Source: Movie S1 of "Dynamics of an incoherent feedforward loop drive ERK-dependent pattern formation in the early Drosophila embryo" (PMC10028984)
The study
The authors use blue light to switch on Ras/ERK signalling in living early Drosophila embryos, and film how ERK target genes respond, including brachyenteron (byn), a gut regulator gene.

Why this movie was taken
It compares two light doses in otherwise wild-type embryos carrying OptoSOS (light-activated Ras/ERK input), MCP-mCherry and byn tagged with MS2 loops. Blue light was given from nuclear cycle 10 to one half of the ventral surface, away from the poles; the view lies within the lit region. Top: high light; bottom: low light (8-fold lower). Left: raw red-channel images, where bright foci in nuclei are sites of active byn transcription; red-tagged OptoSOS, which moves to membranes when activated, shows in the same channel. Right: segmented nuclei; orange marks nuclei with a byn burst in that frame, and blue presumably the other nuclei. Images were taken every 30 s as z stacks and shown as projections. Timer (mm:ss) counts from the start of nuclear cycle 14 and runs to 31:30. Scale bar 10 µm.

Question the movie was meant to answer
Does the light dose affect byn transcription during nuclear cycle 14, and if so, how?

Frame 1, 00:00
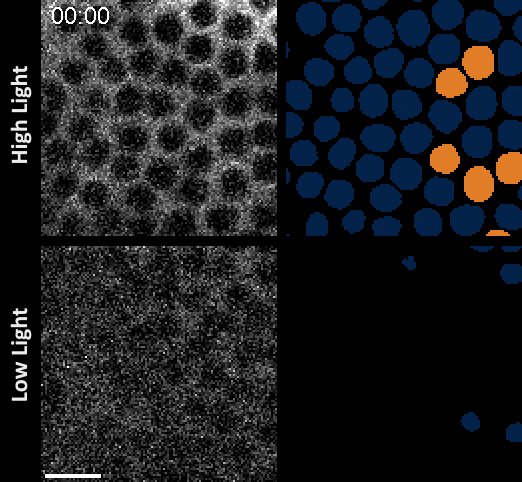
The system is the syncytial Drosophila blastoderm: nuclei share one cytoplasm under the plasma membrane and enter the long nuclear cycle 14, when membranes grow down between them. Normally the receptor Torso activates Ras/ERK only at the embryo's poles. From other work, ERK relieves Capicua repression of targets such as huckebein (PMC13086492) and tailless, and Tailless helps switch on byn in the posterior, future hindgut region. Here OptoSOS drives Ras away from the poles, where byn is normally silent. MCP-mCherry binds the MS2 loops of nascent byn RNA, so each active gene copy should appear as a nuclear focus. The test is whether input strength changes how many nuclei fire, when, and for how long.

At the start of cycle 14, the high-light embryo has well-formed interphase nuclei that exclude the red-tagged proteins. Signal around them is about twice as bright as in the low-light embryo, as expected if more OptoSOS is held at membranes, though nuclear stage and expression level could contribute. Six nuclei, two cut by the edge, are scored as bursting, all toward one side of the field; no foci stand out clearly in the raw image, so these calls are tentative. In the low-light embryo, nuclei are barely resolved and only a few are segmented, probably because they are still re-forming after mitosis or the signal is weak. Its lack of scored bursts therefore says little yet about dose.

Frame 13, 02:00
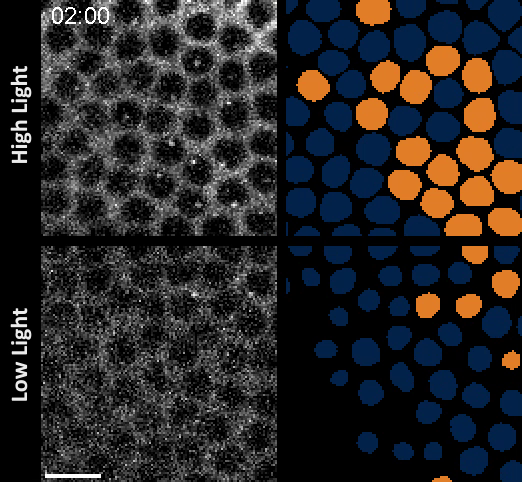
Strong Ras input is now driving byn transcription in many ventral nuclei. In the high-light embryo scored nuclei rise from 6 to about 17, mostly within the first 90 s and then levelling off, and distinct MCP foci now sit inside several of them, so real transcription supports the earlier tentative calls. ERK has been activated since cycle 10, so upstream activators such as Tailless have probably already accumulated, and byn can restart soon after mitosis. Most active nuclei keep their score between frames, but a few drop out, as expected for bursting. The far side stays mostly silent, perhaps from uneven input, patterning or detection.

The low-light embryo's nuclei emerge progressively from one side as they exclude tagged protein, consistent with post-mitotic re-formation and growth. Its first six scored bursts appear only at 02:00, on that same side, with little clear focus signal. The delay may partly reflect later nuclear re-formation or poor detection, so dose is not yet isolated as its cause.

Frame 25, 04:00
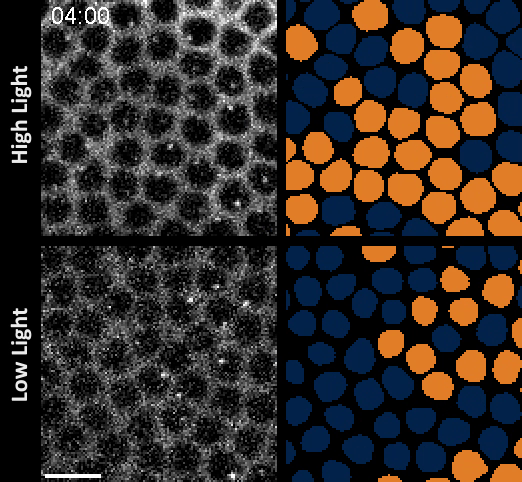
Both embryos are now recruiting nuclei into byn transcription, so the weaker Ras input is enough to switch the gene on. In the low-light embryo scored nuclei rise from 6 to about 15, mostly after 03:00, and discrete MCP foci now support many of the calls. Its nuclei have become resolvable across the whole field, yet the far side remains silent. Missing nuclei therefore no longer explain that silence, although weak foci could still go undetected.

The high-light embryo climbs from about 17 to nearly 30, so the earlier levelling off was only a pause. Activity reaches the previously quiet far side, which was evidently delayed rather than incompetent. Some nuclei there and in the centre switch on, off and on again between frames, consistent with bursting but also with foci near the scoring threshold.

Both embryos start from the same side, perhaps because positional factors help byn activation. Low light so far means later, sparser firing; nuclear timing may contribute.

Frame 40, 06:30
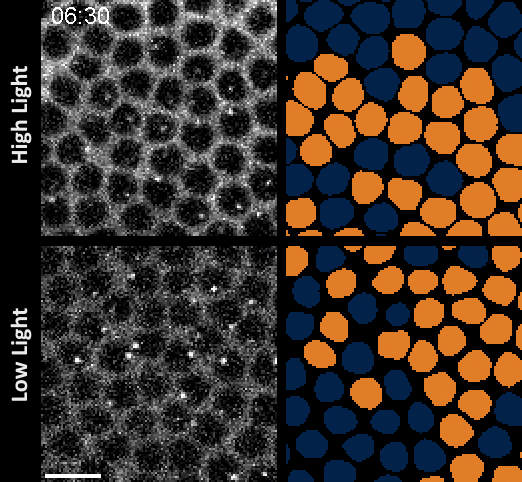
The weaker Ras input has now nearly caught up with the stronger one in the number of nuclei firing byn. In the low-light embryo scored nuclei rise fairly steadily from about 15 to 27 or so, and several hold bright, discrete MCP foci. Nuclei on its previously silent far side begin firing from 04:30, so they too were delayed rather than unable to respond; one corner there remains mostly off.

The high-light embryo has stopped gaining ground, fluctuating around the mid-20s to about 30. Individual nuclei still turn over: a few central ones fall silent while neighbours toward one edge start, and one border region stays largely off. A steady number of active nuclei therefore hides switching of individual nuclei, consistent with bursting plus borderline detection.

So far dose mainly shifts onset. Lower ERK activity may take longer to bring upstream activators to a threshold, after which byn fires similarly. Whether the activity lasts equally long is still open.

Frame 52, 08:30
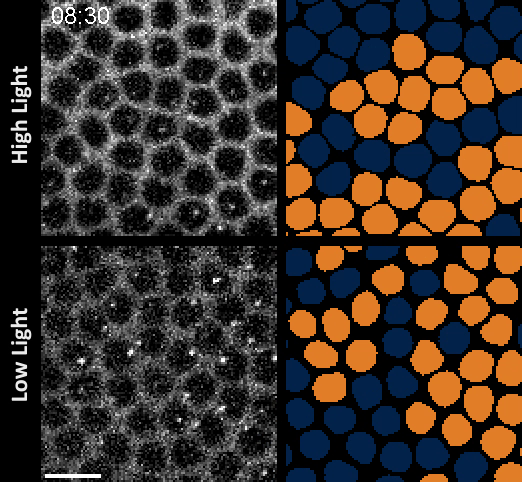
The weaker Ras input now sustains byn in about as many nuclei as the stronger one. The low-light embryo fluctuates between roughly the mid-20s and low 30s and ends near 28, about level with the high-light embryo. Several of its nuclei keep bright MCP foci for the full two minutes, indicating continued RNA production or repeated polymerase loading rather than isolated short bursts. Recruitment extends among nuclei on the formerly late side, but one corner stays mostly silent.

In the high-light embryo, nearly every nucleus is scored active at 08:00, then only about 27 remain at 08:30. Matching foci do not appear in the raw image, and nascent transcripts would be unlikely to vanish from so many nuclei together within 30 s, so this is probably a scoring error. Clear foci are about as numerous as at 06:30, so transcription is not yet visibly weakening. A central patch is now silent, which nuclear turnover could explain.

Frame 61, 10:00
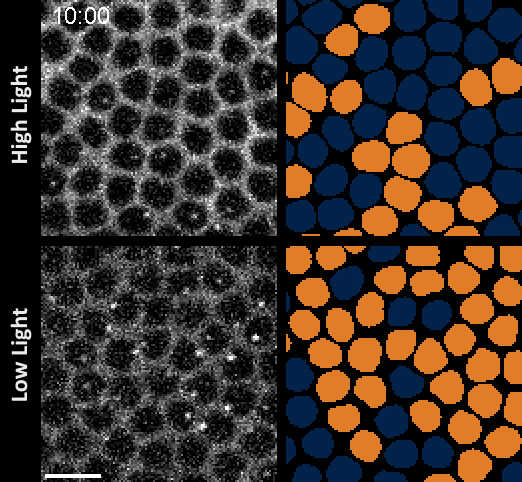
The strongly driven embryo is now losing byn transcription while the weakly driven one still gains, so dose may affect how long firing lasts as well as when it starts. In the high-light embryo, scored nuclei fall from about 27 to 18, below the range held since 06:30, mostly between 09:00 and 09:30. Neighbouring nuclei near the centre and along one side fall silent together, only a few elsewhere switch on, and the brightest MCP foci are mostly gone. Tagged protein stays bright around intact nuclei, so bleaching or damage is an unlikely cause.

The low-light embryo climbs from about 28 to 35 scored nuclei, with bright foci in several and recruitment reaching its quiet corner.

Strong ERK may induce a delayed, high-threshold repressor of byn. Huckebein is one candidate: from other work it responds only to higher ERK doses than Tailless (PMC13252119). Feedback on the pathway is the alternative. Neither is measured here, and a temporary lull remains possible.

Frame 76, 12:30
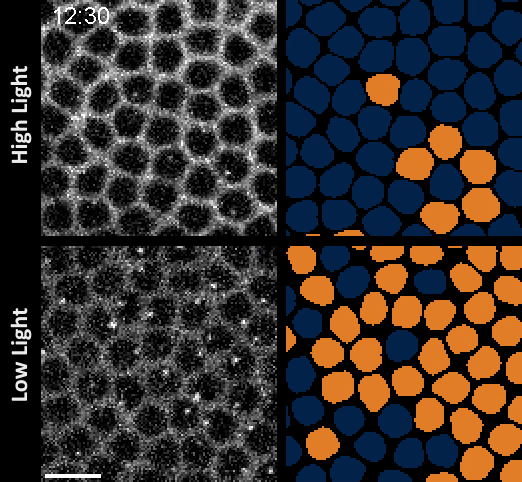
Strong Ras input now looks unable to sustain byn, while weak input still does. In the high-light embryo, scored nuclei go from 18 to about 8, counting edge slivers. They dip at 10:30, partly rebound through 11:30, then fall quickly. One side empties between 12:00 and 12:30, leaving mainly a small group on the opposite side, with a couple of discrete MCP foci. Two nuclei there fire again after a silent frame, so these genes still restart occasionally. This stepwise loss suggests that bursts are becoming rarer or weaker, and a temporary lull is now less likely.

The low-light embryo holds about 33 to 36 scored nuclei and keeps bright foci, with its quiet corner still mostly off. With byn still firing there at the same clock time, a general stage-dependent shutdown is unlikely.

Signal between the high-light nuclei has kept rising since the start of cycle 14 as byn fades. Part of that signal is OptoSOS held at membranes, so the light-driven input has probably not failed, although growing membranes also sharpen it. Silencing then more likely acts downstream of SOS recruitment, through a dose-dependent repressor or feedback. ERK activity itself is not reported.

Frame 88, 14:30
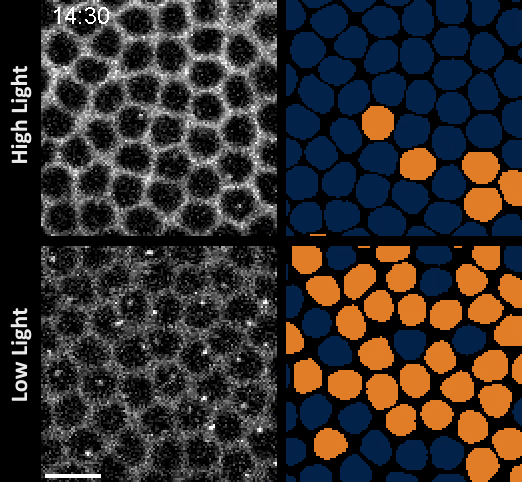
Strong Ras input now leaves byn mostly off, with occasional firing in scattered nuclei, while weak input keeps most nuclei active. In the high-light embryo, scored nuclei go from about 8 to 11 at 13:00, hold near 9, then fall to about 6, so the steep loss has slowed rather than reversed. One nucleus within the remaining active group is scored throughout and keeps a discrete MCP focus, so shutdown is not yet complete in every nucleus. Several brief calls elsewhere lack a clear focus; weak restarts or calls near the detection threshold could explain them.

The low-light embryo reaches about 37 scored nuclei at 13:00, then drops to about 32 at 13:30 and stays near that level. Some central nuclei go silent and fire again, so here switching off is reversible, as expected of bursting. One nucleus in the mostly quiet corner fires throughout, so that corner is not wholly unable to respond.

The lasting contrast suggests that strong input makes restarts rare, rather than merely shortening single bursts. Whether this acts through a repressor or pathway feedback remains unknown.

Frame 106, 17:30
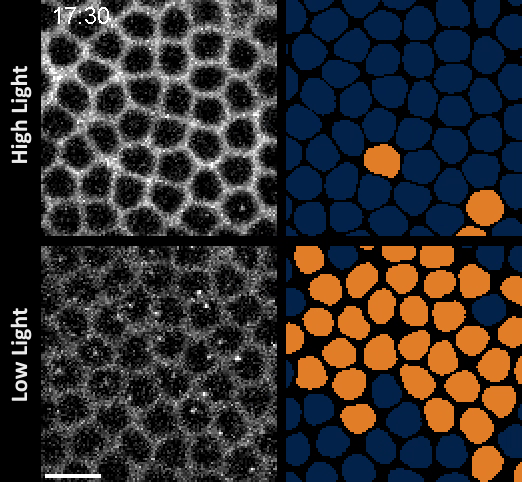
Strong Ras input has now almost completely silenced byn, while weak input keeps most nuclei transcribing. In the high-light embryo, scored nuclei halve from about 6 to 3 between 15:00 and 15:30, then stay at 2 or 3. The long-active nucleus loses both its score and its MCP focus at 15:30, then regains them at 16:00 and keeps a discrete focus through 17:30. Its promoter can evidently still restart, so shutdown is not strictly irreversible.

In the low-light embryo, roughly 31 to 38 nuclei are scored. A central group falls silent around 15:00–15:30 and fires again by 17:00, so the gaps remain reversible. Several nuclei on the mostly quiet side are scored at 16:30, but most drop out within 30 s and lack strong foci, suggesting weak bursts or threshold noise. The brightest foci are about as numerous at 17:30 as at 14:30, so RNA output per active nucleus shows no clear decline. A delayed repressor or feedback that acts only at high dose would still explain the contrast.

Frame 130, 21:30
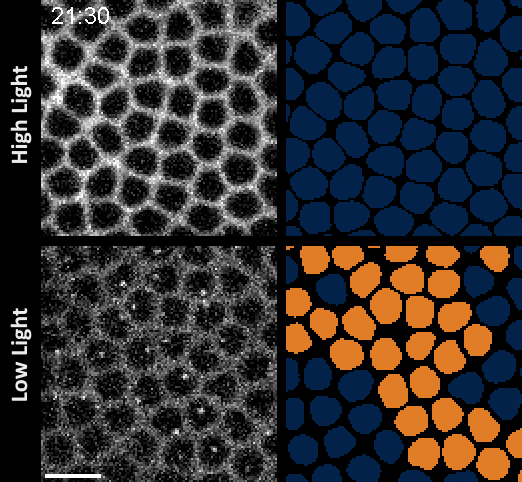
Strong Ras input has now brought detectable byn transcription to a stop, while weak input still sustains it. In the high-light embryo, the long-active nucleus keeps its score and a fading MCP focus until 20:00, then goes silent by 20:30. Other calls are brief and lack clear foci, the last ones being edge slivers, and at 21:30 no nucleus is scored. The tagged proteins stay bright around intact nuclei, so this looks like transcriptional shutdown rather than loss of reporter or damage.

The low-light embryo rises from about 34 scored nuclei to 38 at 19:00–19:30, then drops to about 31 by 20:00 and stays near there, and the active nuclei are being redistributed. On the flank where firing began, the scored share falls from five of eight nuclei at 17:30 to one of seven at 21:30, after being nearly complete until 13:30. Meanwhile activity stays high in the centre, and a few nuclei in the formerly quiet region start firing, some with clear foci. Bright foci persist, so this is a regional loss rather than general weakening. Positional inputs might be narrowing the domain from that flank, though these losses may reverse.

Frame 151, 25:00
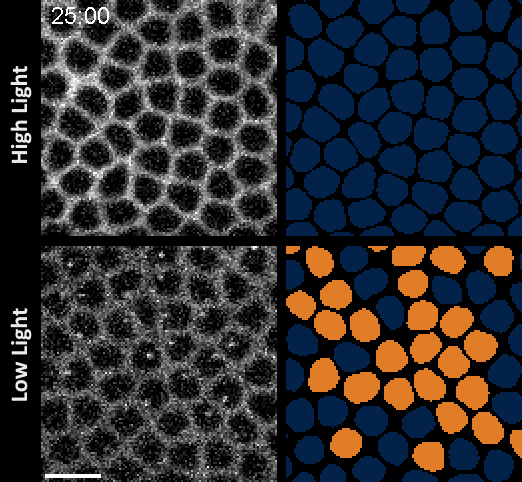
Strong Ras input now leaves byn off, with no convincing restart, while weak input still drives reversible bursting in a redistributed set of nuclei. In the high-light embryo, one nucleus is scored for a single frame at 24:30, but it has no clear MCP focus and is probably threshold noise; no other nucleus is scored. Most silent gaps in low-light nuclei end within about a minute, so this near-total silence across the whole field points to sustained inhibition or lost activation rather than long gaps between bursts. Intact nuclei and abundant tagged protein still argue against damage.

The low-light embryo swings between about 27 and 33 scored nuclei, ending near the bottom of that range. A central group goes silent around 23:00–23:30. Some of it restarts by 24:00, but one nucleus stays off through 25:00. On the flank that fired first, a few nuclei fire again between 22:30 and 24:30, never more than half of those in view, and only one of six is active at 25:00. The retreat from that flank is therefore holding so far, although its genes can still restart.

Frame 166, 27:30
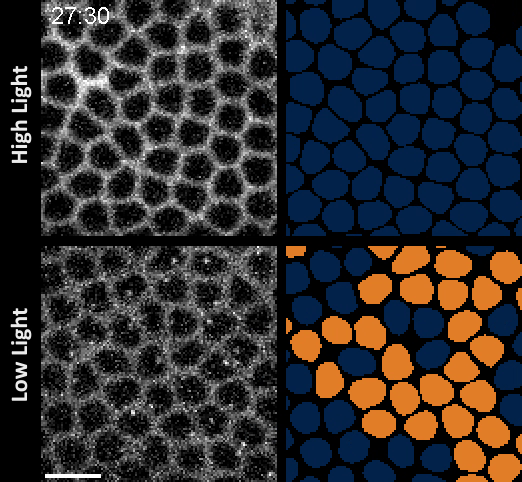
Weak Ras input is still recruiting and restarting byn-transcribing nuclei this late in cycle 14. In the low-light embryo, scored nuclei rise from about 27 to 31 or so, counting edge slivers. Even the flank that fired first recovers in part: four of six nuclei are scored at 26:00, but only one of the five still in view at 27:30. Its silence is thus reversible, yet the recovery does not last. Two neighbours below the central group fire by 25:30–26:00 and stay on. A pair in the centre goes silent at 26:00, and both are firing again by 27:00. Two nuclei just above them drop out at 26:30–27:00 and are still off. One corner remains mostly silent. Some MCP foci are visible, but many calls rest on faint ones, so RNA output per nucleus cannot be judged well.

In the high-light embryo, no nucleus is scored and no clear focus appears. Low-light gene copies still restart at the same age, so the arrest remains tied to dose. It probably reflects lasting repression or lost activation, though this movie cannot tell which.

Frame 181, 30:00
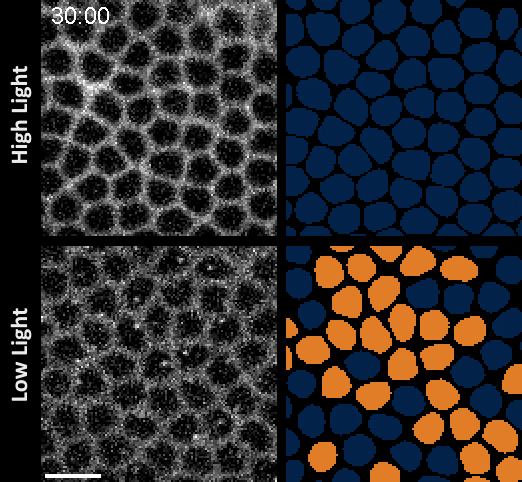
Weak Ras input still keeps byn bursting across much of the field, while strong input leaves it silent. In the low-light embryo, scored nuclei drop from about 31 to 27 by 28:00 and 23 at 29:00, then recover to about 30. The pair above the centre that had switched off by 27:00 is firing again at 30:00, one member having flickered on and off first. In the central pair below, both go silent at 28:00, but only one is firing at 30:00. These restarts show that many promoters remain available late in cycle 14. The flank that fired first is the exception: at most one of its four nuclei still in view is scored at any time from 28:00 to 30:00, so its partial recovery has ended. Local loss is thus masked by firing elsewhere. Some discrete MCP foci persist. One nucleus newly scored in the quiet corner lacks a clear focus and may be threshold noise.

No high-light nucleus is scored, and the last firing backed by a focus was at 20:00. Weak input has now outlasted strong input by ten minutes, supporting dose-dependent byn duration; a delayed repressor or pathway feedback remains a guess.

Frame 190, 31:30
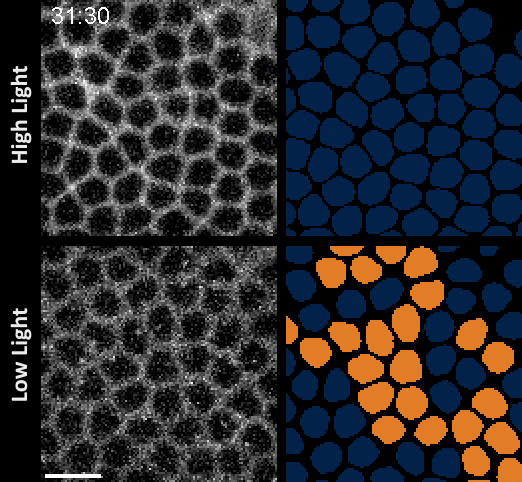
Strong Ras input keeps byn silent to the end, while weak input still drives bursting nuclei. No high-light nucleus is scored and no clear MCP focus appears, so convincing firing has been absent since 20:00, over eleven minutes.

Low-light scored nuclei hold near 29 or 30 through 31:00, then drop to about 24 in the last frame. Several nuclei around and beside the centre switch off between 30:30 and 31:30, the first-firing flank stays almost wholly silent, and few distinct foci remain, so transcription may be starting to wane. The overall drop barely exceeds earlier flicker, however, and the movie ends before it can be tested. Restarts continue: one nucleus fires from 30:30, another from 31:00. The doubtful quiet-corner call lasted a single frame, as expected of noise.

In these two embryos, then, strong input gives an earlier but transient pulse, and weak input a later but sustained one, with similar numbers firing at peak. ERK may turn byn on at modest levels and, when strong, induce a slower repressor or feedback, though neither is shown here.

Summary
In the syncytial blastoderm, light-activated SOS drives Ras/ERK in ventral nuclei where byn is normally silent. From other work, ERK relieves Capicua repression (PMC13086492), allowing activators such as Tailless to switch on byn. MCP foci report nascent byn RNA.

With strong input, scored nuclei rose from 6 at 00:00 to nearly 30 by 04:00, then held roughly level with individual turnover. Sustained decline began around 09:00, leaving about 18 at 10:00 and 8 at 12:30. One persistent nucleus fired until 20:00. None was scored from 21:30 onward except a single one-frame call at 24:30 without a clear focus.

With weak input, nuclei became resolvable later. Scored bursts began at 02:00, reached about 35 by 10:00, then fluctuated between about 23 and the upper 30s. Nuclei repeatedly fell silent and restarted, and about 24 were still scored at 31:30. Activity also shifted: the flank that fired first was almost fully active at 08:00–13:30 but mostly silent after 20:00, apart from a partial recovery near 26:00, while the centre kept firing.

Signal between nuclei was about 1.5 to 2 times brighter at high dose. Another movie of the study shows the same contrast between lit and unlit halves of one embryo, so it probably reflects OptoSOS held at membranes, together with membrane growth. In the high-light embryo it rose as byn fell, peaking near 21:00, so loss of the light-driven input is an unlikely cause of shutdown. A delayed repressor or feedback downstream of SOS recruitment could explain it, but neither was observed. The known ERK feedback on Torso (PMC12356409) acts above the step OptoSOS drives.

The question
Yes: in these two embryos, dose changes how long byn stays on more than how many nuclei can fire. High light gives an early, transient pulse; low light gives sustained bursting. The 06:30 frame shows similar recruitment, 14:30 shows the split (about 6 versus 33 scored nuclei), and 25:00 and 31:30 show silence versus continued activity.

The duration difference is clear here, though there is one embryo per dose. Companion movies agree: when high light stops after cycle 13, about 27 of 45 nuclei still fire at 31:00, and in a half-lit embryo byn is nearly gone from the lit side by 16:00 while about half of the unlit side stays active. Shutdown therefore seems to need strong input during cycle 14. The onset difference is only partly answered, because low-light nuclei were barely resolved at 00:00. Late low-light calls often rest on faint foci, so RNA output is uncertain. The movie does not identify the mechanism.

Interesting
1. The side that fired first behaves differently at the two doses. In high light, one corner of it held most of the last active group (14:30), and across nuclei onset did not predict the last firing. In low light, most of that side fell silent first, after 20:00. A fixed on-time per nucleus therefore fits poorly; position probably matters. Moderately sure; map nuclei against embryo axes and ERK, Tailless and Huckebein levels across several embryos.

2. Low-light foci are weaker in the last minutes than at 06:30: the strongest tenth are about a fifth dimmer, although many nuclei are still scored and the background signal has not faded. Output per gene may fall while bursting persists, but depth or scoring could contribute. Low confidence; quantify focus intensity in full stacks and check with single-molecule FISH in fixed embryos.

3. One low-light corner stays mostly silent (about a fifth of calls late on), yet isolated nuclei there fire (14:30, 25:00). Local patterning may make activation rarer rather than impossible. Fairly sure of the pattern, unsure of the cause; map light and ERK activity, then repeat in embryos with altered anterior–posterior or dorsal–ventral patterning.

